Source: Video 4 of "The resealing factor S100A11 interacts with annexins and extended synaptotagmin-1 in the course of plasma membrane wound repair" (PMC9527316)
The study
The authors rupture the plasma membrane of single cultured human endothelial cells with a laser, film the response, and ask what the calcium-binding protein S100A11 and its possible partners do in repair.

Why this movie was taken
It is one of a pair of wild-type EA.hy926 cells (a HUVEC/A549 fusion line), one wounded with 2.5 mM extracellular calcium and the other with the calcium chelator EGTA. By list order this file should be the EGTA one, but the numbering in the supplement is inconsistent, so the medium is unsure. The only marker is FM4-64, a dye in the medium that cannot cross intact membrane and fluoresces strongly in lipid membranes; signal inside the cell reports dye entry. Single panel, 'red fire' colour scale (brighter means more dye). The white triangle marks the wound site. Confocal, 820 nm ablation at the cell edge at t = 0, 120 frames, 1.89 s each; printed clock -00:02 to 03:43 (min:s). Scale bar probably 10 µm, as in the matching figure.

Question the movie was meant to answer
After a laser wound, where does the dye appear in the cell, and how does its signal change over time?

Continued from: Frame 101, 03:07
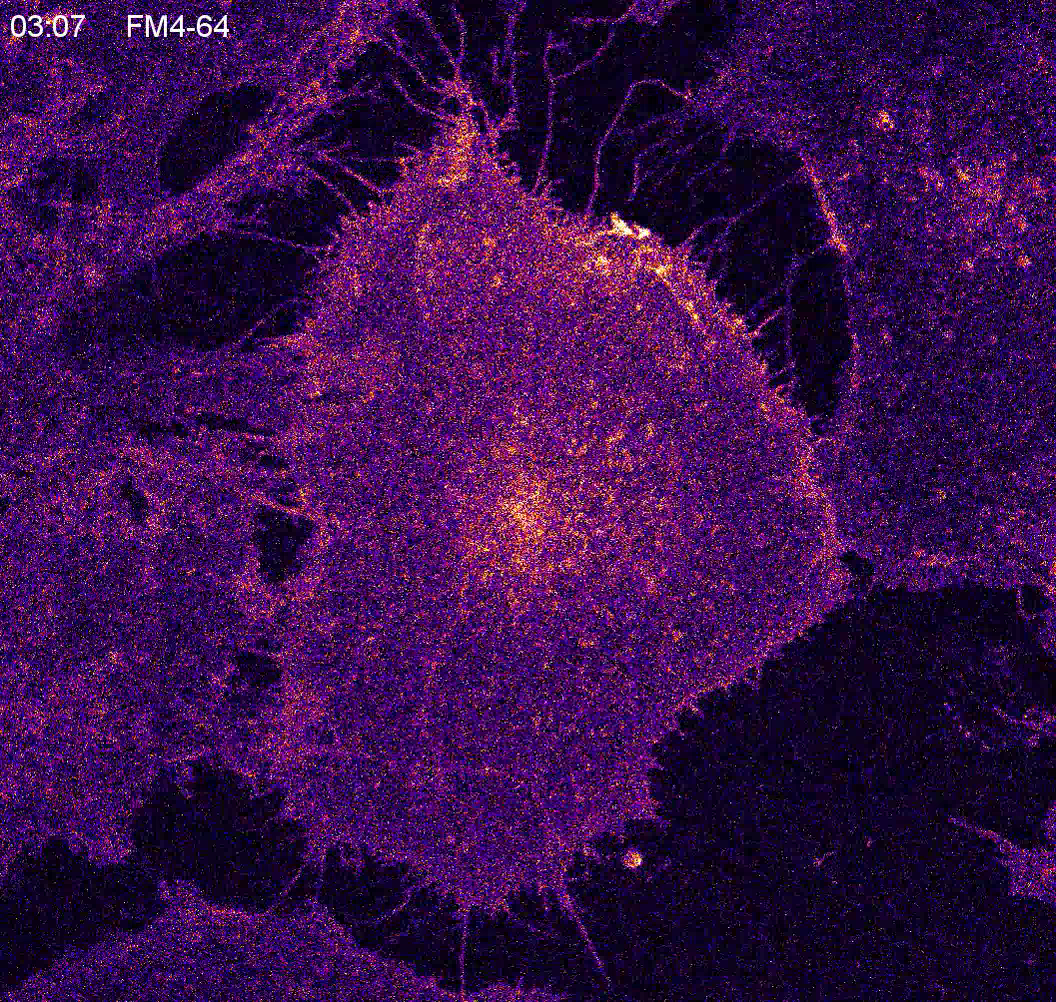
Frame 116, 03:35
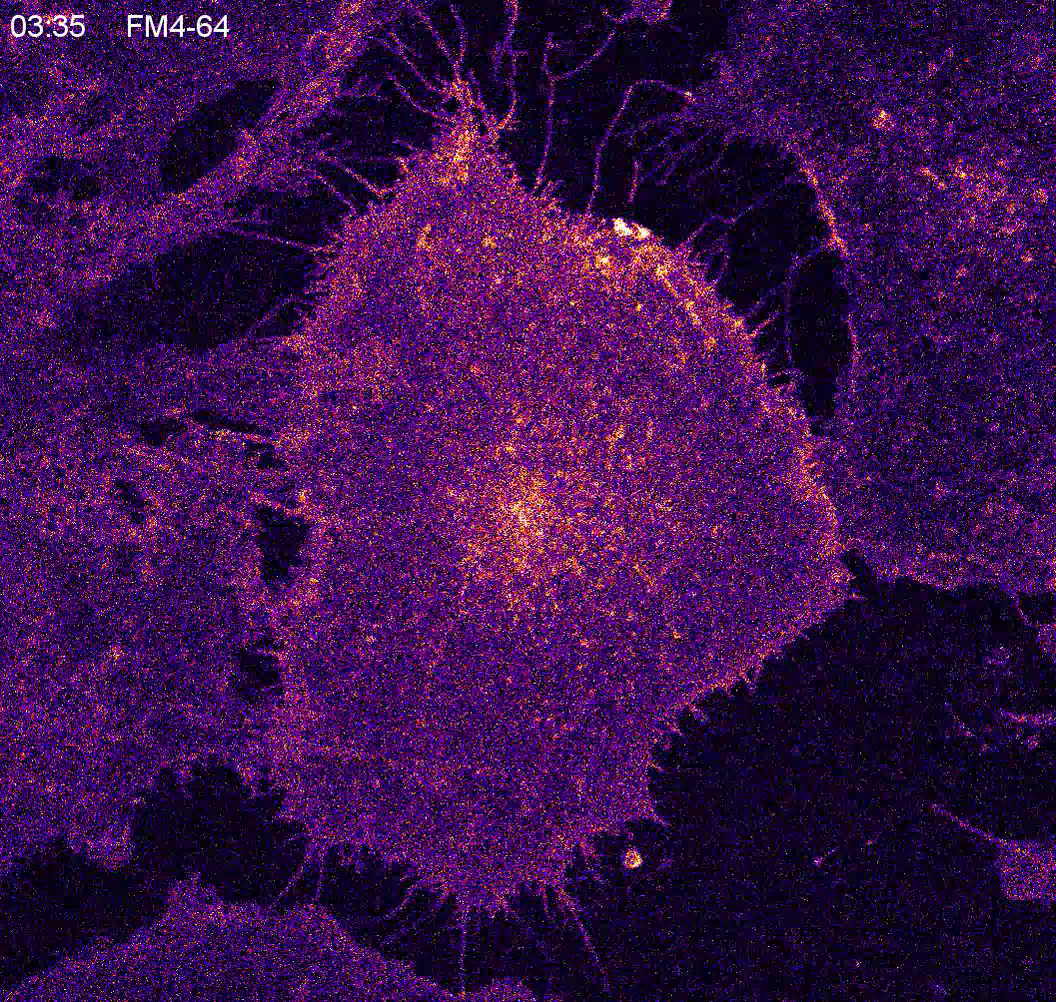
The wounded endothelial cell is still filling with FM4-64, a little more slowly than before and at about half the rate of the first minute. The perinuclear membranes and the cytoplasm out to the far margin continue to brighten, and the cell is now nearly half again as bright as just after wounding, while the neighbours stay level. Only the zone behind the hole is close to steady, probably because its membranes are nearly saturated. The slower gain may mean partial narrowing of the hole, gradual filling of the available membrane, or both; it is not the stop expected from resealing. The clumps and the line along the wounded flank remain crisp, so they are lasting membrane structures. The beads, now larger than in the first minute, still cling to the edge without clear shedding or uptake.

At the lateral corner, the gap opens further until about 03:16 as the neighbour's thin margin draws away, then stays open. Along the cell's lower edges, fine fibres and short spikes become more distinct with little withdrawal of the margin, so filopodial extension or brighter labelling explains them better than retraction.

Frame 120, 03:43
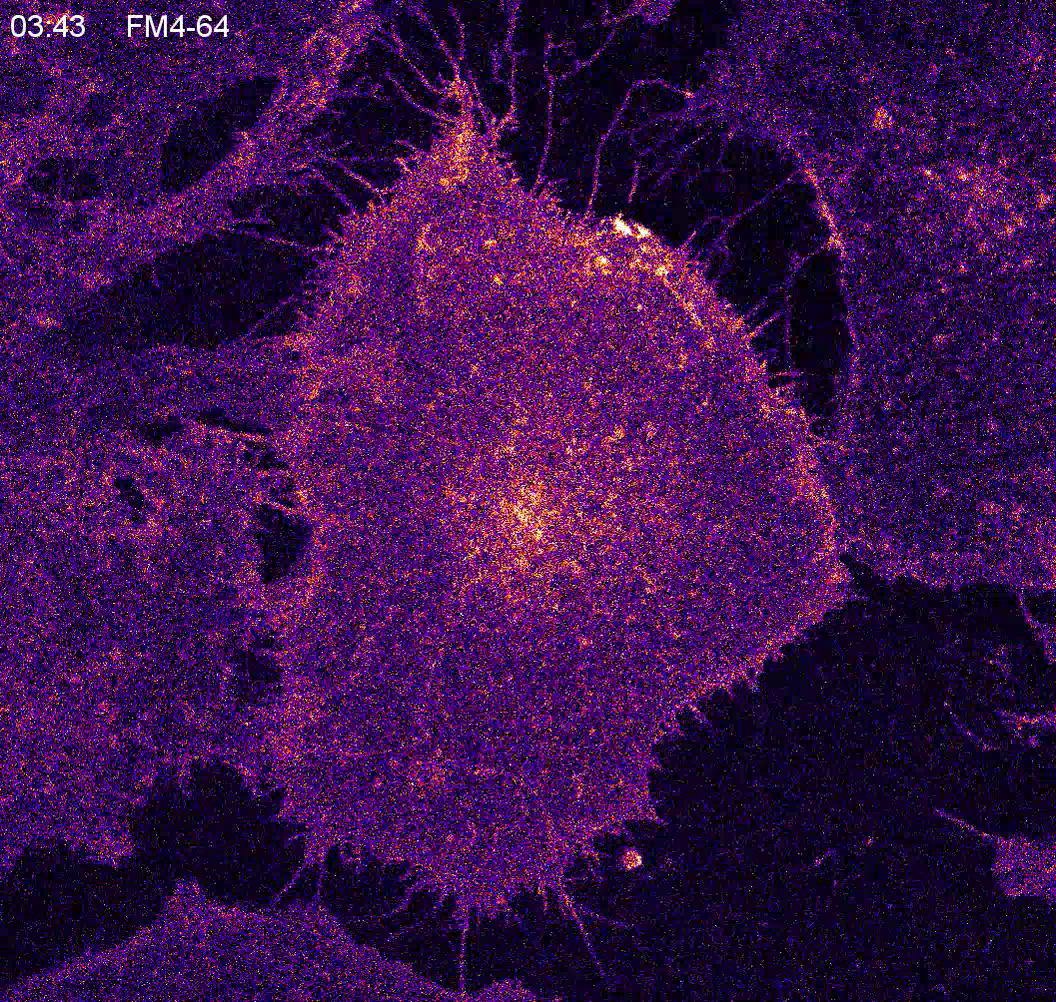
The wounded endothelial cell shows no end to FM4-64 entry before the movie stops. Eight seconds add too little to see by eye, but the slow rise of the last half minute continues without a plateau, and the zone behind the hole stays level while the beads still sit on the wound edge. Bleaching or saturation could hide some entry but could not create this gain.

Along the flank facing its other neighbour, a small intercellular gap stays partly filled, perhaps by a thin lamella, while the gap above it stays open and the one at the lateral corner narrows slightly, so margins are still moving.

Over the whole movie, dye entered within seconds at the wound, spread along the margin, then reached the perinuclear region and finally the far side, so the whole cell filled progressively. The paired wild-type cell behaves differently: its dye burst peaks about 4 s after wounding and then fades, and the rest of the cell barely changes. This cell therefore failed to reseal within the 3 min 43 s filmed, which is what loss of extracellular calcium predicts and makes EGTA the likely medium, as the list order suggests.

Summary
The endothelial cell's plasma membrane keeps FM4-64 out of the interior until a laser opens a hole; dye then binds membranes inside. At -00:02 the cell is intact, with weak surface signal and a perinuclear cluster, probably endosomes. By 00:01 bright beads, probably crumpled membrane, sit on the wounded edge. Dye labels the cortex behind them quickly until about 00:09, then that zone approaches a local ceiling while label moves on: along the margin and to the pointed tip, to the perinuclear region from about 00:25, and to the half of the cell farthest away from about 00:55. The gain continues to 03:43 at about half its first-minute rate, with no plateau. The beads persist and enlarge, without clear shedding or uptake, and the cell's margin becomes spiky.

In other cells with calcium, laser holes close within seconds (MCF7, about 5–7 s, PMC7895973), while in Dictyostelium in EGTA dye entry does not cease (PMC5964096). This cell follows the second pattern. No repair protein was imaged here.

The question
FM4-64 appears first at the wounded edge and just behind it, then along the adjacent margin, then in the perinuclear region, and last at the far side. The signal rises within seconds, levels off only near the hole, and keeps rising elsewhere until the whole cell is about half again as bright; frames at -00:02, 00:17, 01:13, 02:10 and 03:43 show this, while neighbours stay level or dim. Membrane farther away is reached later, with a delay growing roughly as the square of distance, as diffusion from one entry point predicts. Because the wound zone does not drain as the rest fills, redistribution alone cannot explain the gain, so the hole very probably stayed open. In the paired wild-type movie the dye burst peaks at about 4 s and fades, with little change elsewhere, as expected of a resealed cell. This movie is therefore most likely the EGTA one, in line with the list order. One cell per condition and differing wounds limit the comparison, and dye cannot show the size of the hole.

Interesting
1. Perinuclear membranes brighten far from the wound until the last frames, while the wound zone is almost steady. Leaked dye binding dense ER and nuclear membrane is the likeliest cause; endosomes converging near the Golgi could add to it. The gain is certain, its target is not. Test with ER and Rab11 markers, and by adding dye only after wounding.

2. Clumps and a thin line, roughly parallel to the wounded flank, emerge from about 01:42 and persist, as does a curved line toward the pointed tip. They could be membrane folds, ER or membrane gathered against actin bundles. The lines are fairly certain, their identity is not. Test with z-stacks, LifeAct and an ER marker.

3. Much of the wounded cell's margin becomes spiky, including far from the hole (from 00:45). Some edges draw back and leave fibres, while along the free lower edge spikes reach beyond the early outline, so retraction and filopodial growth probably both occur. The change is fairly certain, the cause weakly supported: contraction, weakened adhesion in EGTA or light damage. Test with myosin or formin inhibition, calcium imaging, and sham irradiation in each medium.

